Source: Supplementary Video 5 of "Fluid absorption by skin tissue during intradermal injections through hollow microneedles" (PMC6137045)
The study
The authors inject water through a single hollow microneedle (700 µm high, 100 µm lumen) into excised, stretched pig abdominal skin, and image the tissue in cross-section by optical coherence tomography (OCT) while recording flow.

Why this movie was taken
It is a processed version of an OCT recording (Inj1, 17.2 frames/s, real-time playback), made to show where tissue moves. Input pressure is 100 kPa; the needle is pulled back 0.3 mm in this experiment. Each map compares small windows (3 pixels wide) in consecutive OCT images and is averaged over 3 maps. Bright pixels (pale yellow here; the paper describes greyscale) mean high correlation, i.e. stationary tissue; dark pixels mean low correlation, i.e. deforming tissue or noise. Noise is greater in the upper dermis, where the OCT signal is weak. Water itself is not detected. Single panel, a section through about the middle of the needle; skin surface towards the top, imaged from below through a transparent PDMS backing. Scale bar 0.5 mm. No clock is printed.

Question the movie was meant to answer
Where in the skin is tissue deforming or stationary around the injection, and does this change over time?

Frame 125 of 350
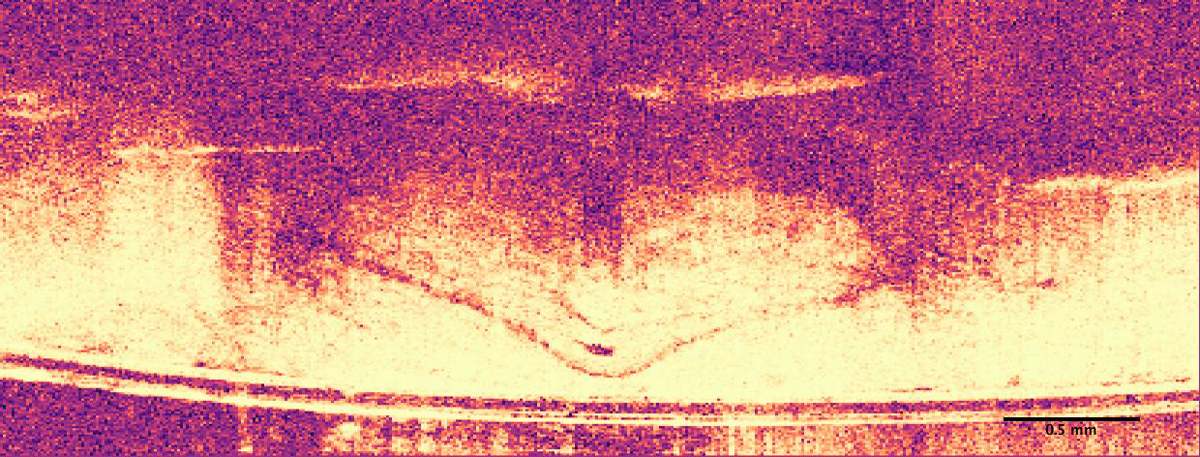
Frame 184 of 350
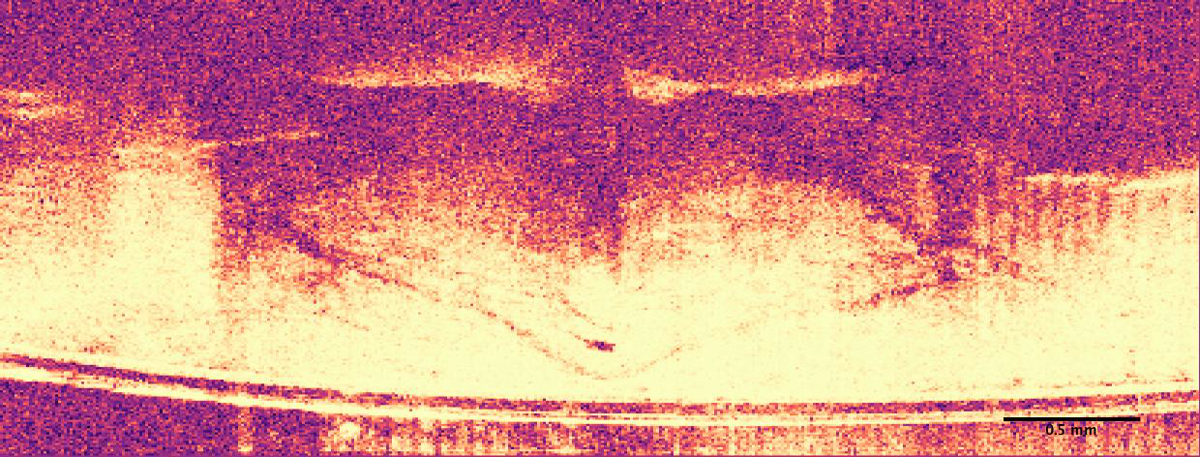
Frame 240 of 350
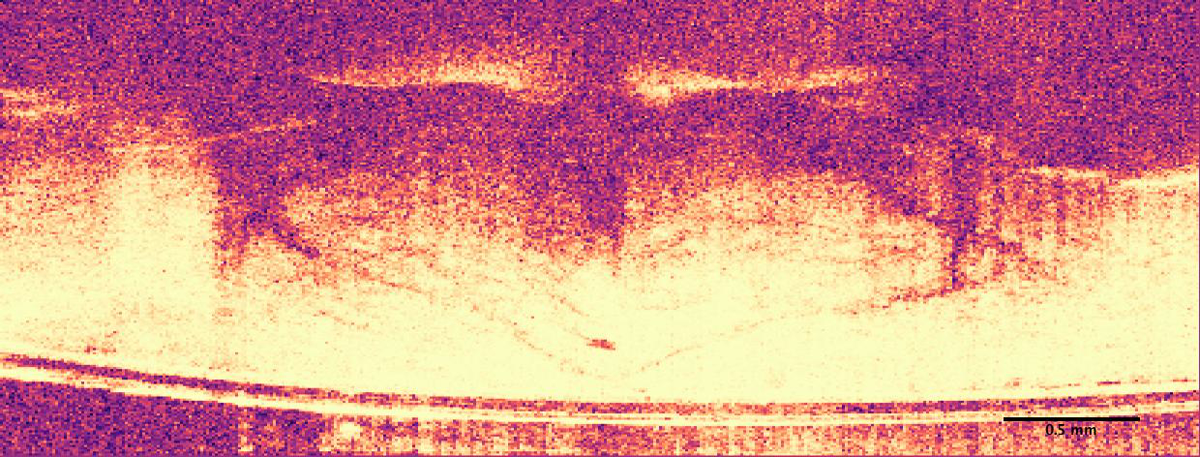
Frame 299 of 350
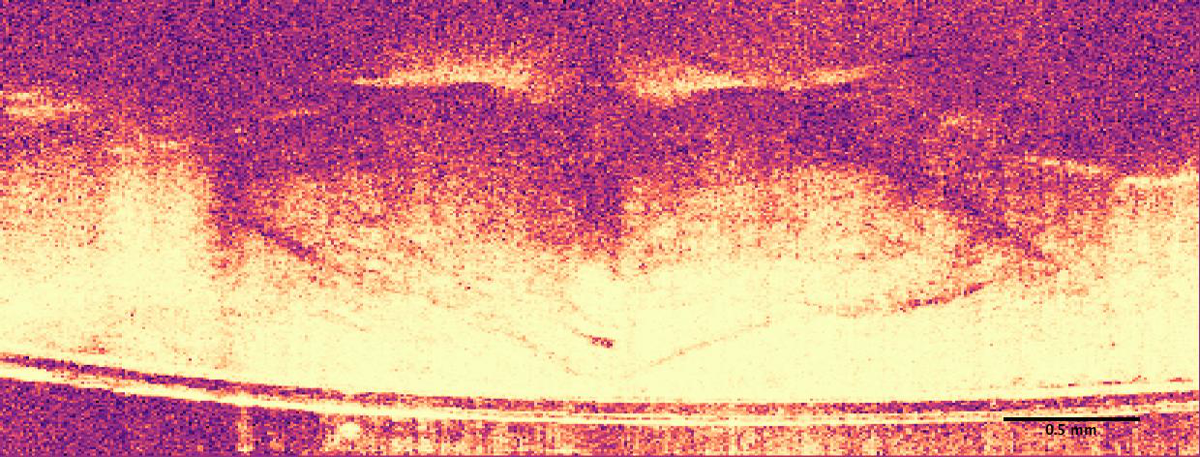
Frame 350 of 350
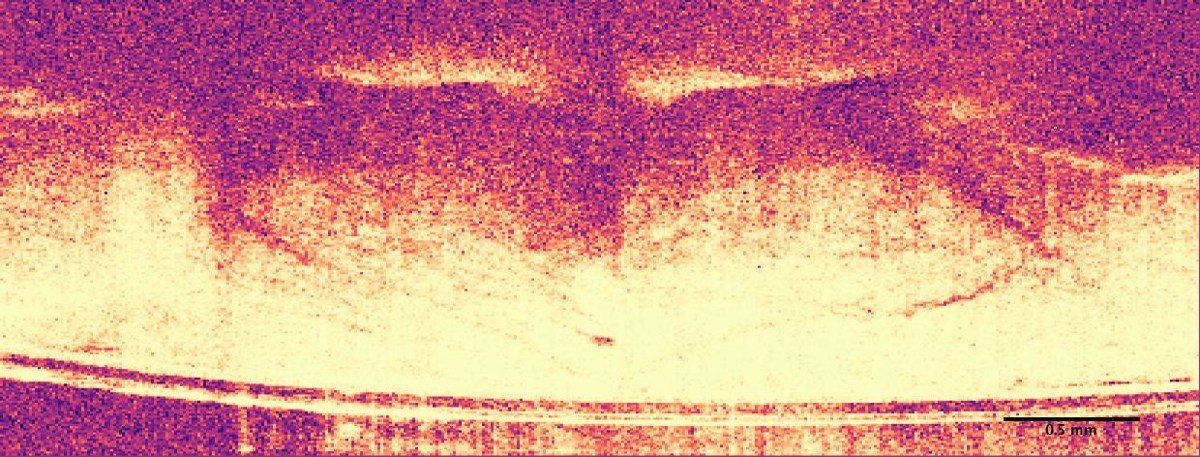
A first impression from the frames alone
The margin nearly sticks at one seam and then hands strain to an outer strand in about a second. Seen: the vertical limb drifts only slightly outward through frames 184-260. Between about 260 and 280 it largely disappears while an oblique strand farther out becomes the main low-correlation path. The other flank shows no equal step. Inference: the advance is intermittent, as if a septum, fibre bundle or layer holds load and then yields. This differs from smooth percolation or plain creep. Shadowing may contribute to the vertical limb, so the change of path is stronger evidence than its darkness.

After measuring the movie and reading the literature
Swelling skin slides along two margins, no jump
On one side of one water injection into pig skin, the swelling tissue strained along two internal margins at the same time, and the inner one faded over seconds while the outer, present long before, carried on, so strain was not seen to jump between them.

What cannot be tested comes first: no collagen image, local pressure or frame-by-frame flow is supplied, so the cause stays open, and everything rests on one flank of one injection.

When water enters skin through a microneedle, the tissue swells as a lobe whose edge must strain against tissue that has not yet swollen. The first reader saw this edge on the right flank hang at a vertical seam and then pass its strain to an outer strand in about a second, as if a fibre bundle had held and yielded.

The structures are there. A dark limb lies near x 945-970 with an oblique strand outside it, and late in the movie the limb is gone. The lower limb is more than a shadow: in raw OCT, tissue inside it rises while tissue just outside hardly moves, and the same test gives almost zero before injection. Its upper part lies in a weak-signal column and cannot be trusted.

Holding and handing over is not supported. The limb slows after about frame 200 but keeps moving. The strand is already separate by frames 151-161 and its darkness is flat from 145 to 310. Patches that follow both structures show motion steps across both in 19 of 20 windows from frame 135 to 343. The limb fades at frame 285 low down and at 312-321 higher up, over 2-3 s. The surface above rises steadily.

Several measurements go the other way. Below y260 a sudden change fits as well as a gradual one. The inner step may drop near frame 265, but not significantly (p = 0.13). Fixed patches gave a negative outer step before frame 190, so the early outer motion depends on where it is sampled.

The better reading is two margins straining together around a wedge of dermis that moves outward and barely rises. That the inner one quietens because swelling slows, and that layering or the surface crease sets the shape, is inference.

The source paper reports a deforming band moving outward, prints a 14 s map containing both strands without comment, and plots displacement across a single band in the second injection. That injection shows no such pair, and the left flank here shows at most one clear step. Stepwise release on injection is described for layered aorta; it is not demonstrated here. Modest interest.

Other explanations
1. Intermittent advance: a septum or fibre bundle holds and then yields in about 1 s. For: the limb slows after about frame 200; the inner step may fall near 265-270 (p = 0.13); below y260 a sudden step fits as well as a gradual fade. Against: the strand predates the event by about 100 frames and does not darken; the upper limb fades about 36 frames later than the lower; both margins are active in 19 of 20 windows, before and after; the surface shows no step. About 15%.

2. Shadow or low-signal noise. For: the limb above y about 230, and the upper patches of the outer strand, lie in a weak-signal column under a raised stratum corneum bump. Against for the lower limb: real displacement steps in raw OCT with a null near 0; the limb drifts outwards while the bump stays near x 955-960. About 7% as main cause.

3. Through-plane motion or a branching 3D surface cut by one section. Untestable here. About 3%.

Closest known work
PMC6137045 (source, opened) is nearest: same movie; reports the moving deforming band, pictures both strands in Fig. 5b, and for Inj2 plots displacement and outward motion across a single band (Fig. S6). Left as new: that two margins on one flank of Inj1 strain simultaneously around a barely rising, outward-moving wedge.

PMC13308357 (opened in passages): injection into layered aortic wall gives stepwise pressure drops, read as successive small failures. Same idea of intermittent release in layered tissue; differs in measuring pressure and true delamination, whereas no step is established here.

PMC13193004 (not opened; abstract): diffuse infiltration or single-plane delamination in aorta.

Five searches found no other real-time OCT of dermal strain margins during injection.

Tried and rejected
Left-flank edge tracking at y205-237 failed (stuck at the search start, x 540); at y240-270 the left edge moves in threshold jumps, so 'no equal step on the left' is neither supported nor refuted. Fixed-threshold tracking on the right at y240-270 jumps too (965 to 1020 near frame 315) when it switches strand; not counted as motion because the minima tracks are continuous. Magma inversion fitted poorly (mean error 15.7), so mean RGB was used. Raw-brightness logistic widths of 99 and 131 frames are inflated by background brightening and were replaced by contrast fits. The claim that the inner step halves at 270 was dropped after a check (p = 0.13). Video 3 was opened but not used. Movie-to-OCT time matching is approximate (slope about 1.10, about 5-10 frames). Not run: displacement analysis of the Inj2 OCT at matched late times.

